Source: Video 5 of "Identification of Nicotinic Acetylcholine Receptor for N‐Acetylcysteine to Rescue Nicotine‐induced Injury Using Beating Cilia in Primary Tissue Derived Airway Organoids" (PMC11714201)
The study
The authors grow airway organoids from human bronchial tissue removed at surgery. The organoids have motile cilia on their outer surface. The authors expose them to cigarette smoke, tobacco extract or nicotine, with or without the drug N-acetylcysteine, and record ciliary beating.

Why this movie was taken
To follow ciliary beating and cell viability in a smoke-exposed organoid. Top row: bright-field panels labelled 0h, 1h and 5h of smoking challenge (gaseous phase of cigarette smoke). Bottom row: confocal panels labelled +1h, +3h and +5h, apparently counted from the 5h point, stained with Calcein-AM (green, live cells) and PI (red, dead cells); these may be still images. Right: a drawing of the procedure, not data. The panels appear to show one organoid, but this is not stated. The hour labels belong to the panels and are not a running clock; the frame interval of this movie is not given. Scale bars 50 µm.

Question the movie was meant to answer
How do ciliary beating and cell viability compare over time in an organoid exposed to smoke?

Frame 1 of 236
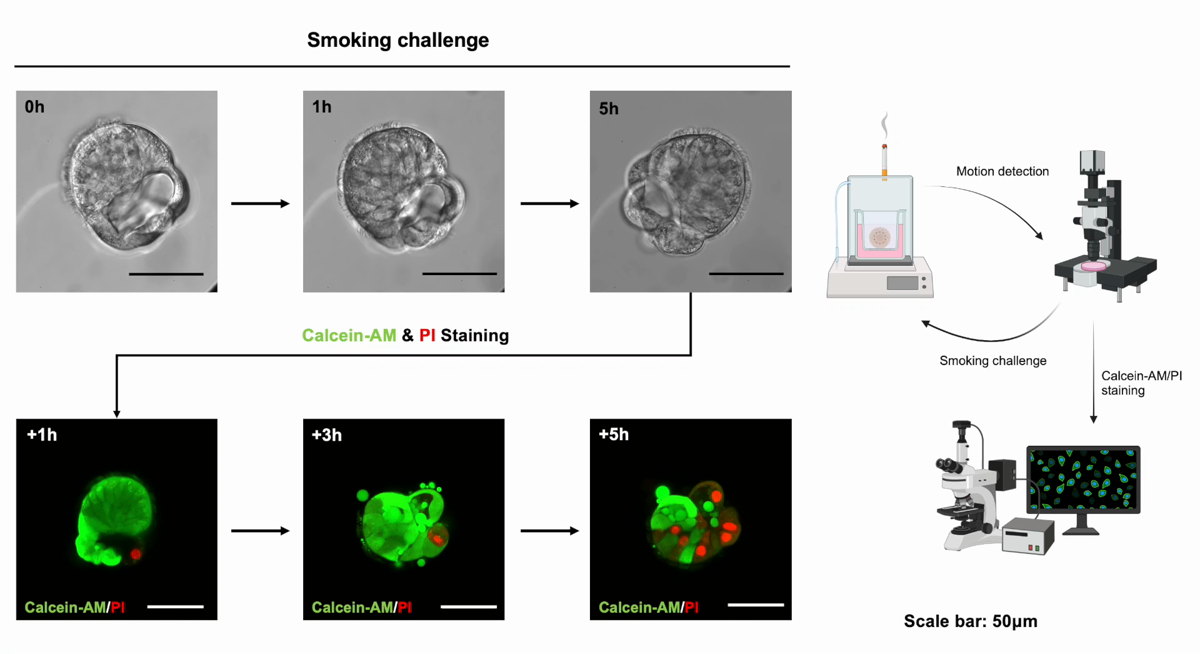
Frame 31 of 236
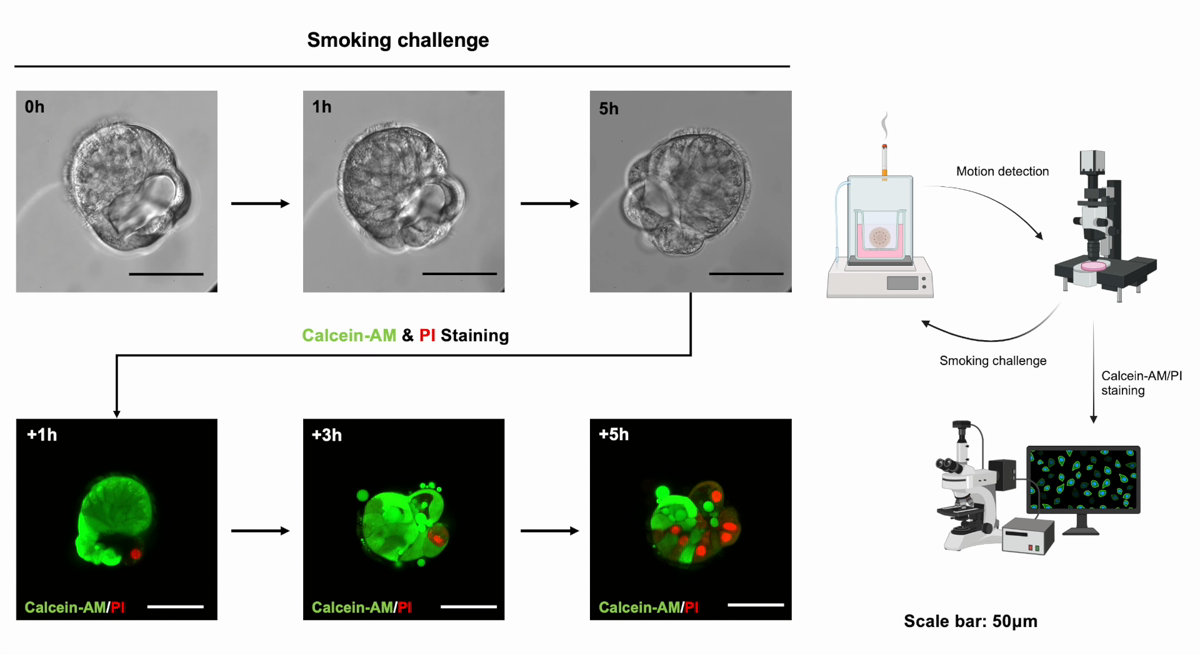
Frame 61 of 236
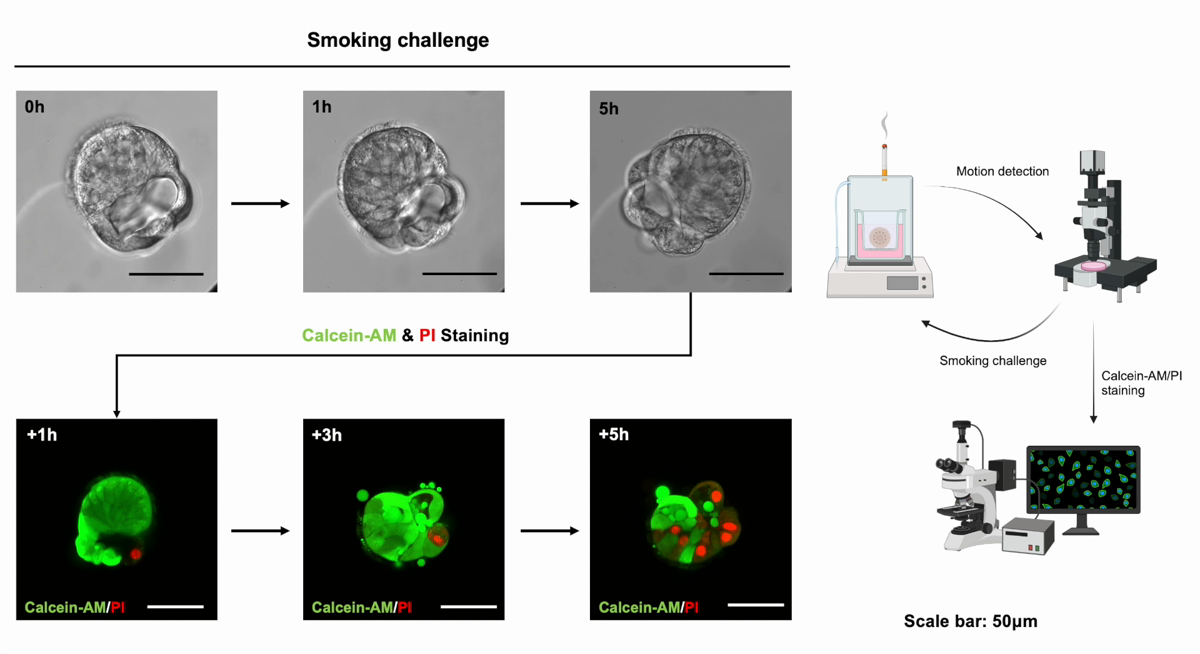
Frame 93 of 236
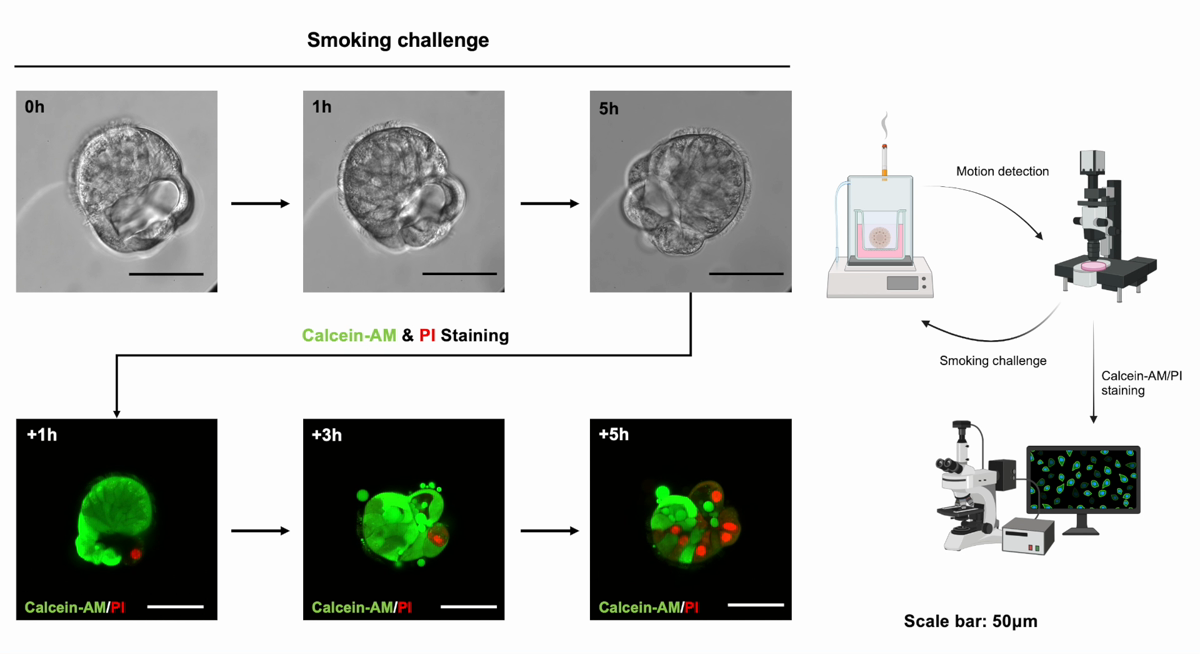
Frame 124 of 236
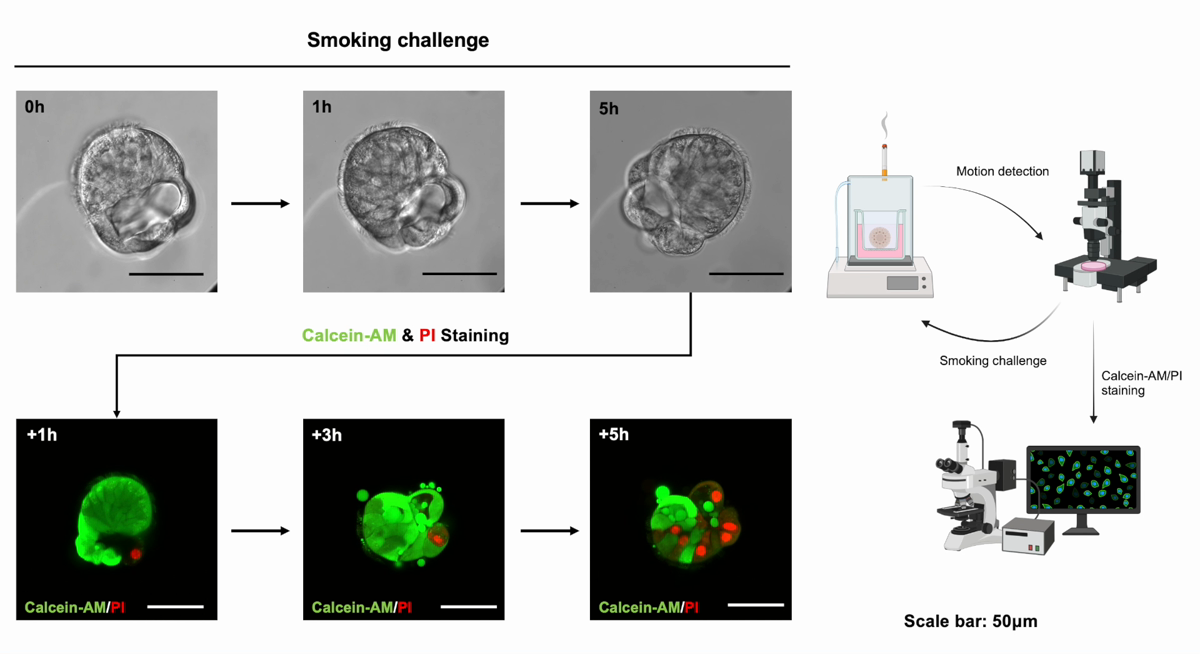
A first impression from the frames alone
Cilia are retained but stand motionless before widespread membrane failure. Seen: at 5h the tufts are sharply resolved and keep the same posture throughout, while 1h tufts change posture over still cells. At +1h after that point most cells hold calcein and one nucleus is clearly PI-positive; about six are PI-positive by +5h. Established: beating needs ATP and working axonemal dynein, and calcein retention reports esterase activity and membrane integrity. Inference: the motor fails in cells that still have intact membranes, without shedding of cilia. This would be a functional arrest, possibly reversible. Viability was not stained at 5h itself, and this movie has no unexposed control.

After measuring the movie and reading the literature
Smoke stops cilia before most cells die
In one smoke-exposed human airway organoid the cilia are still attached at five hours but do not move, and an hour later nearly all the cells in view still hold a live-cell dye; the paper already reports this order of events.

What could not be tested comes first. This movie has no viability stain at 5h, no stained unexposed organoid, no washout and no reading of ATP, redox state or early death. Cause, mechanism and reversibility are therefore open, and the sequence rests on one organoid.

Within that limit the observation holds. At 5h a sharp ciliary fringe keeps its posture from first to last frame. The ciliated rim changes by 4.4-10 grey levels per update at 1h but only 0.46-0.57 at 5h, within the range of the non-ciliated rim. The 1h panel proves that beating is detectable through this sampling. Against complete stillness, the 5h ciliated rim is 1.4-1.7 times its interior, so tiny flicker is not excluded. The panel updates on its own schedule, unlike the confocal stills, so it is probably a live clip.

PI-positive objects number one at +1h, one at +3h and five to six or more at +5h. One cell is thus already positive at the first stain: arrest precedes widespread membrane failure, not necessarily all of it. Calcein area rises before it falls, and each image is a single, partly saturated plane of a rotated organoid. At +1h the dome holds calcein with a faint ciliary fringe, and the PI cell lies elsewhere.

Motion is also lost in 3 of 3 other gaseous-smoke organoids by 3h, with retained cilia clear in one. Unexposed organoids keep moving. However, 10% condensate does not stop motion by 9h, whereas 20% does, and 10 mM adiphenine does too. None of the five movies opened has viability staining, so the order is not retested. The paper's vehicle control falls to about 60% by 3h, against about 10% with smoke, so culture decline may contribute.

The interpretation is partly supported. Arrest before widespread membrane failure is likely; motor failure as such is unproven. PI is a late sign, so the arrested cells may already have been dying.

The source paper states this result in the title of Video 5, in Results and in Discussion. Figure 2A was viewed; Figure S7 could not be displayed and only its legend was read. The nearest other paper opened reports smoke extract with alcohol slowing mouse tracheal cilia at doses stated not to kill cells. What remains new is descriptive: attached, motionless cilia in one organoid.

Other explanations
(1) 5h panel frozen or repeated: against, own update times unlike the stills, and three other smoke organoids stop; for, no ciliary signal, and Video 7 shows two panels that look like one clip. About 8%.
(2) Beating hidden by sampling or low amplitude: for, few updates and a 1.4-1.7-fold rim excess over interior; against, sharp tufts, all still, and 1h beating seen through the same sampling. About 8%.
(3) Culture run-down as sole cause: for, vehicle falls to about 60% by 3h, no 5h control for this movie; against, smoke falls to about 10%, and unexposed organoids still move at 3h and at 9h in Video 4 (includes whole-organoid rotation). About 10%; likely a contributor.
(4) Arrested cells were already committed to death: PI is a late sign, and calcein-positive blebs appear at +3h; no early marker. About 50%, and compatible with the observation.
(5) PI counts distorted by focal plane and orientation: one plane per time, organoid rotated. About 20% that this changes the apparent trend.
(6) Later death caused by dye, washing or laser: no dye-only control. About 15%.
Rivals are not mutually exclusive.

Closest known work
PMC11714201 (source, opened): same movie, same sequence. Nearest other paper opened: PMC8946168, smoke extract plus alcohol slows mouse tracheal cilia from 11 to 6 Hz by 3h at doses stated not to kill cells, with PKC-epsilon activation and later deciliation; same in loss of function without death, differs in slowing rather than stopping, in alcohol co-exposure and in later loss of ciliated cells. PMC6722047 (opened): smoke drops beat frequency at once in human small-airway cultures, with overt tissue damage in some cultures; no live/dead imaging found in the passages read. PMC5187524 (opened): review, smoke modulates beating. PMC6052543 (abstract only): reversible ciliostasis by 2% NaCl. Left as new: only the description that cilia stay attached and motionless, n = 1 here.

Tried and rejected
Beat frequency: too few irregular updates. First rim/body statistics: the 0h mask failed because the organoid moves. Frozen-panel test against the confocal stills: not frozen by timing, not proven. Figure S7 display failed twice. Unit-wide claim that tobacco extract stops cilia: rejected, 10% condensate keeps motion. My first draft's 5h rim range (0.35-0.57) included a mostly non-ciliated sector; corrected to 0.46-0.57. Side check: in Video 7 the 0.5 mM NAC 2h and 3h panels correlate at 0.97 at four matching times, against 0.16 for 1h versus 2h, so they look like one clip shown twice; not used as evidence of motion at 3h.

